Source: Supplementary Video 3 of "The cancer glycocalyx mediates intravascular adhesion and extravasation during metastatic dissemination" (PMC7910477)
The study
The authors grow perfusable human microvascular networks in microfluidic devices from endothelial cells (HUVEC) and lung fibroblasts in a fibrin gel. They perfuse human cancer cells through them and test what components of the glycocalyx, the sugar-rich cell surface coat, and the hyaluronic acid receptor CD44 do in the interaction of tumour cells with vessels.

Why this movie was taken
To follow CD44 on live tumour cells in the networks over time. The tumour cells are MDA-MB-231 breast cancer cells made to overexpress fluorescent CD44 (human CD44s cloned into an mCherry lentiviral plasmid). White: CD44 on tumour cells. Green: GFP in endothelial cells, marking the vessels. Fibroblasts and gel are not labelled. Live confocal imaging, single panel, 30 min between frames, 11 frames; no clock is printed and the time of the first frame after perfusion is not stated. Scale bar 30 µm. No blocking treatment is mentioned for this movie.

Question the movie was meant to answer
Where is CD44 on the tumour cells over time, and how do the cells' shape and position relative to the vessel change, if at all?

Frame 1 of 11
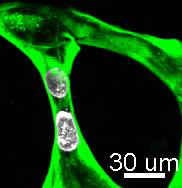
The endothelial cells have assembled into hollow, branching tubes within fibrin, and two breast cancer cells sit inside a narrow segment just below a junction. GFP fills the endothelial cytoplasm, so the wall is brightest along its edges, where it is seen side-on, and the lumen between is dim. Unlabelled fibroblasts and gel occupy the dark surroundings. Tumour cells carried by flow generally stop where a vessel is too narrow for them, or where they adhere. Here both cells, about 16 µm wide, nearly fill the lumen and are elongated along it (roughly 22 and 30 µm), so physical trapping is the likely cause of arrest, though adhesion may add to it.

CD44 is a transmembrane receptor that binds hyaluronic acid and links to the cortical actin through ERM proteins; the movie asks whether it redistributes as the cells engage the wall and perhaps cross it. At this point CD44-mCherry outlines both cells, consistent with the plasma membrane, with inner puncta that could be vesicles or surface folds. The lower cell is brighter, probably from higher expression, and has a thick CD44-rich cap at its end facing the junction. Both outlines are smooth, with no clear protrusion through the endothelium, so the cells appear still intravascular.

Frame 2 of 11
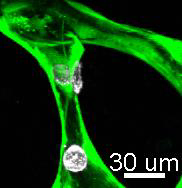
The upper tumour cell has begun to cross the endothelium within this half hour, and more than half of its CD44 signal already lies on the gel side. The CD44 signal now forms a faint, shortened part inside the vessel and a brighter strip about 25 µm long against the outer face of the wall, and the two are joined across the GFP-positive wall by continuous CD44 about 12 µm long. Total CD44 in the two parts stays within about 5% of the single cell seen before. That fits one cell straddling the wall and argues against a newly arrived cell; a division, or two parts overlapping at different depths, is less likely but not excluded. The opening in the endothelium is not resolved. The outer part is brighter for its area, so CD44 may be concentrated there, or more membrane may be stacked in a thin strip seen edge-on.

The lower cell slid roughly 20 µm along the lumen, away from the junction, and rounded to about 18 by 20 µm where the vessel widens. So its earlier elongation was probably imposed by the walls, and its arrest was not firm; residual flow or crawling could have moved it. CD44 still rings its whole surface, with no protrusion through the endothelium.

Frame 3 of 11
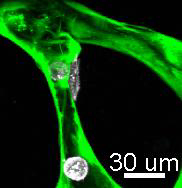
The tumour cell's outer part is spreading along the gel-facing side of the endothelium while transfer across the wall pauses. The strip has lengthened from about 25 to 34 µm while staying about 7 µm wide, and its blunt, CD44-rich lower end has become a taper. Its total CD44 signal did not rise, so the membrane already outside is probably being drawn out thinner, and CD44 now covers it more evenly. Its close contact with the wall fits adhesion there, probably to basement membrane matrix, more than migration into fibrin.

The part inside the vessel is now a rounded body about 14 µm across with a faint, nearly closed CD44 outline, and it still holds about 40% of the cell's signal. CD44 still joins it to the strip across the wall, over about 7 µm, narrower than before. One straddling cell therefore remains the best reading, although two touching cells would look similar in a single view.

The lower cell shifted only about 7 µm further along the lumen and is now almost spherical, about 18 to 20 µm wide. CD44 still surrounds it, with no clear polarisation, so it looks loosely held rather than spreading.

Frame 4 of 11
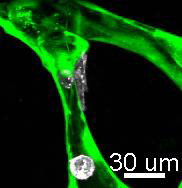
The tumour cell resumes its passage: the share of its CD44 signal inside the vessel falls from about 40% to 25% while the outer part gains and the total stays the same. Outside, it has lengthened from about 34 to 45 µm, mostly at the tapered end pointing away from the junction, and it still hugs the wall. This directional growth suggests that actin-driven protrusion is following an adhesive surface, probably the basement membrane. CD44 covers the whole strip as scattered bright puncta rather than concentrating at the advancing tip.

The part inside the vessel has shrunk to roughly 10 by 13 µm, lost much of its outline and shifted several micrometres away from the junction relative to the wall. CD44 still runs from it into the outer part across a thin, weak band of GFP. Loss inside balanced by gain outside is what one cell emptying through the endothelium would give, and a focal change alone would not explain that balance.

The lower cell remains round, ringed by CD44 and nearly stationary once whole-field drift is discounted, so it shows no sign of spreading or crossing.

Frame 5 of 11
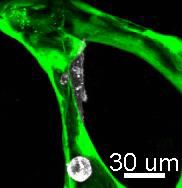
The upper tumour cell is close to finishing its passage across the endothelium. The part inside the vessel has shrunk again, to about 6 by 8 µm and only about an eighth of the cell's CD44 signal, while the outer part has lengthened from about 45 to 60 µm and become broader. The two together still carry the same total, so one cell is emptying itself through the wall; two separate cells or a cell leaving focus would not keep that balance. The link between the parts is now too faint to follow with confidence, so the last piece inside could yet be shed.

Outside, the cell now extends both ways along the wall. CD44 reaches about 9 µm further over the endothelium to the junction's corner, and the far taper lengthens by about 6 µm. A short, blunt CD44-positive lobe also points into the gel, perhaps a first probe of the fibrin. CD44 marks the edges and scattered puncta, without collecting at either tip.

The lower cell stays round, about 19 µm wide, CD44-covered and inside the lumen.

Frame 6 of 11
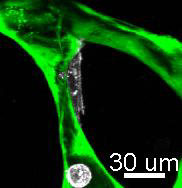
The upper tumour cell is probably drawing the last of its body through the endothelium. The part inside the vessel has lost its outline and is now a loose cluster of CD44 puncta about 5 µm across, holding about 6% of the cell's signal. A few puncta lie over the wall and join this cluster to the outer cell body, so it is probably the trailing end of the same cell, although membrane fragments left behind, or signal from another depth, could look similar.

Outside, net lengthening has nearly stopped, but the cell has changed shape. The blunt lobe seen before is gone, and a slender CD44-lined process now runs beside the wall-hugging taper, slightly away from the endothelium. The straight gel-facing edge and the wispy CD44 at the junction corner suggest a cell pulled taut between adhesions at both ends. CD44 still lines edges and puncta without favouring one tip.

The lower cell moved about 5 µm further down the lumen, still round, CD44-covered and not spreading.

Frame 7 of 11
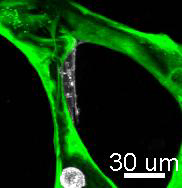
The upper tumour cell has now probably cleared the lumen. The CD44-positive cluster inside the vessel is gone, leaving a dark space. The remaining puncta sit at the endothelial wall and run directly into the outer body, so the last membrane was probably drawn through there. The outer cell now carries about as much CD44 as the whole cell did at the start, so little was lost, though small inner fragments could have washed away or left focus. A band of GFP lies along the lumen side of these puncta, with no obvious gap, consistent with the endothelium closing behind the cell, but the opening itself was never resolved.

Outside, the cell stays about 60 µm long and taut. A thin CD44-positive process now curves roughly 10 µm around the junction corner along the next branch, while the brighter end of the slender far process holds its place. The corner process suggests exploration along vessel surfaces rather than invasion into fibrin. CD44 remains along edges and in puncta.

The lower cell is still round, intraluminal and bordered by brighter CD44, with no sign of spreading.

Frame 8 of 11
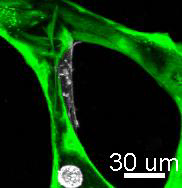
The upper tumour cell now lies entirely on the gel side of the endothelium, as far as this plane shows, and is spreading along the vessel again. The CD44 puncta that sat over the wall have mostly drawn into the outer body's vessel-facing edge. Nearly continuous GFP separates them from the lumen, with only a faint trace of CD44 left at the wall. This fits passage being complete and the endothelium closed, though a gap at another depth can't be excluded.

The far end advanced about 7 µm, taking the cell to roughly 65 µm. Its processes run closer together, and a CD44-bright spot near their end moved outward with them, so some CD44 travels with the leading protrusion, without strong enrichment there. The process around the junction corner did not lengthen, perhaps acting as an anchor. The cell still follows the vessel rather than entering fibrin.

The lower cell remains round, CD44-covered and intraluminal, moving only with field drift.

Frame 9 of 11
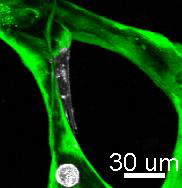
The extravasated tumour cell shifts its reach along the vessel, drawing in the end at the junction while sending a fine process further out at the other. The thin CD44-positive process that curved along the next branch is gone, and the cell now ends bluntly against the endothelium, broadened to about 11 µm with a patch of CD44 along the contact. Detachment and recoil of an adhesion would explain this, although the process may have left focus. My suggestion that it was a lasting anchor now looks weak.

At the far end, parallel CD44-lined processes lie against the vessel, and beyond them a faint thread with a small CD44 spot at its end reaches about 15 µm past the previous tip, so the cell spans roughly 75 µm. The bright spot that led the earlier advance has faded, so CD44 shows no lasting strong enrichment at the tip. Advancing one end while retracting the other could be early directional crawling along the wall.

Two small CD44 puncta lie at the wall on the lumen side of a GFP strand, so some tumour membrane may remain there as a fragment or tether.

The lower cell stays round, CD44-covered and intraluminal.

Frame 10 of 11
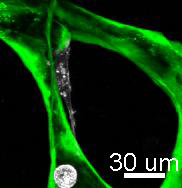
The extravasated tumour cell has stretched to its greatest length, spanning about 80 to 85 µm along the gel side of the vessel. At the far end the parallel processes have merged into one strand about 3 µm wide, which continues as a thin CD44-positive thread a few micrometres past its earlier reach. The tip meets the wall while a dark gap separates the strand's upper part from the endothelium, which suggests tension between attachments at each end. The once-smooth gel-facing edge is now beaded, with a short CD44-positive spike, perhaps a small filopodium or a retraction fibre.

At the junction end, the CD44 contact patch has faded and signal overlaps the corner again. Both ends have therefore extended, so the directional crawling I suggested is not supported. CD44 puncta stay prominent over the cell body, possibly vesicles, folds or adhesion sites, with no strong enrichment at the tip.

CD44 persists as one small spot on the lumen side of the GFP strand, with no visible link to the cell, favouring a left-behind fragment over a tether. The lower cell remains round, CD44-covered and intraluminal.

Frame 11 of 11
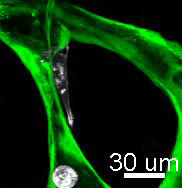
The extravasated tumour cell has abruptly pulled back its far end and may now reach across the wall near the junction. Its far tip withdrew about 20 µm, shortening the cell from over 80 to about 60 µm and leaving a blunt, CD44-bright end with fine side bristles, probably gathered membrane and retraction fibres after an adhesion let go. The gel-facing edge is smooth and taut again, running to a thin process at the junction corner, which suggests tension between adhesions.

On the lumen side of the GFP strand, several hair-like CD44 processes and a bright spot now extend roughly 10 µm beyond the strand, with only a very faint CD44 trail leading back to the cell. This weakens my reading of a left-behind fragment and of completed passage: the cell may still be connected across the endothelium, or be spreading around the vessel at another depth. GFP also fills more of the narrow segment, through endothelial remodelling or a focal shift.

The lower cell remains round and intraluminal, with CD44 brighter on the side away from the junction. Over the movie, CD44 persisted on both cells, with only transient enrichment at tips, while only the upper one spread outside the vessel.

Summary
Endothelial cells form hollow tubes in fibrin, and tumour cells carried into them can lodge in narrow segments, adhere and sometimes cross the wall. At 0 h (first frame), two CD44-overexpressing breast cancer cells nearly filled a narrow segment, smooth and probably held by its walls. By 0.5 h, more than half of the upper cell's CD44 signal lay on the gel side of the endothelium, joined to the part inside by CD44 across the wall. The share inside then fell from about 43% (0.5 h) and 40% (1 h) to 25% (1.5 h), 13% (2 h) and 6% (2.5 h), and was gone by 3 h, while the total stayed within about 5% of its starting value. That is best explained by one cell crossing. The outer part lengthened from about 25 to 60 µm by 2 h, reached 80 to 85 µm at 4.5 h, hugging the vessel, then drew back its far end by about 20 µm at 5 h. CD44-positive processes then appeared beyond a GFP strand, so complete clearance of the wall is uncertain. The lower cell slid along the lumen, became round by 1 h and stayed intraluminal. The segment both cells had filled narrowed from about 17 to 13 µm.

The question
The movie answers it mostly. CD44 stayed on both cells throughout. It covered the round intraluminal cell, usually brightest at its rim (frames 1–11). On the spreading cell it marked edges, processes and scattered puncta, with only transient brightening near tips (frames 8 and 11). From frame 8, one bright punctum in the cell body stayed within a few micrometres while the far tip advanced and recoiled by tens of micrometres. Such puncta could be adhesion sites, vesicles or folds. In other work CD44 promotes adhesion of MDA-MB-231 and similar cells to endothelium and fibronectin through α5β1 integrin (PMC4742209), but no adhesion marker is shown here. Shape and position clearly changed for the upper cell: compact in the lumen (frame 1), divided between inside and outside but joined (frames 2–6), then long and thin along the outer wall (frames 7–11). The lower cell went from elongated to round without crossing. The endothelial opening itself was not resolved, and without blocking, the movie cannot show that CD44 drives crossing.

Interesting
1. The cell with the brighter CD44 signal at the start stayed round, while the dimmer one crossed. In another movie of the same study the brighter of two neighbouring cells appears to cross first. CD44 level alone may therefore not set crossing; position, adhesion or cell health may matter more. With so few cells this is very uncertain. Starting mCherry intensity could be compared with crossing across many cells, with a viability dye.

2. The outer cell followed the vessel for hours instead of entering fibrin. It may be adhering to basement membrane, as proposed for vessel co-option in other tumours (PMC10815934). I am confident of the behaviour, not the cause. Staining for laminin, collagen IV and fibronectin, and blocking β1 integrin or CD44 after crossing, would test this.

3. The far end sent a thin thread along the wall for an hour and lost about 20 µm of it within one 30 min interval, leaving a CD44-bright blunt tip, while CD44-positive hairs appeared on the lumen side of the GFP strand near the junction. Loss of a distal adhesion would explain the recoil. The hairs could be a persistent connection through the wall, renewed probing, or spreading around the vessel at another depth. My confidence is high for the recoil and low for its link to the hairs. Fast, high-resolution z-stacks with a paxillin marker and labelled VE-cadherin would separate these.

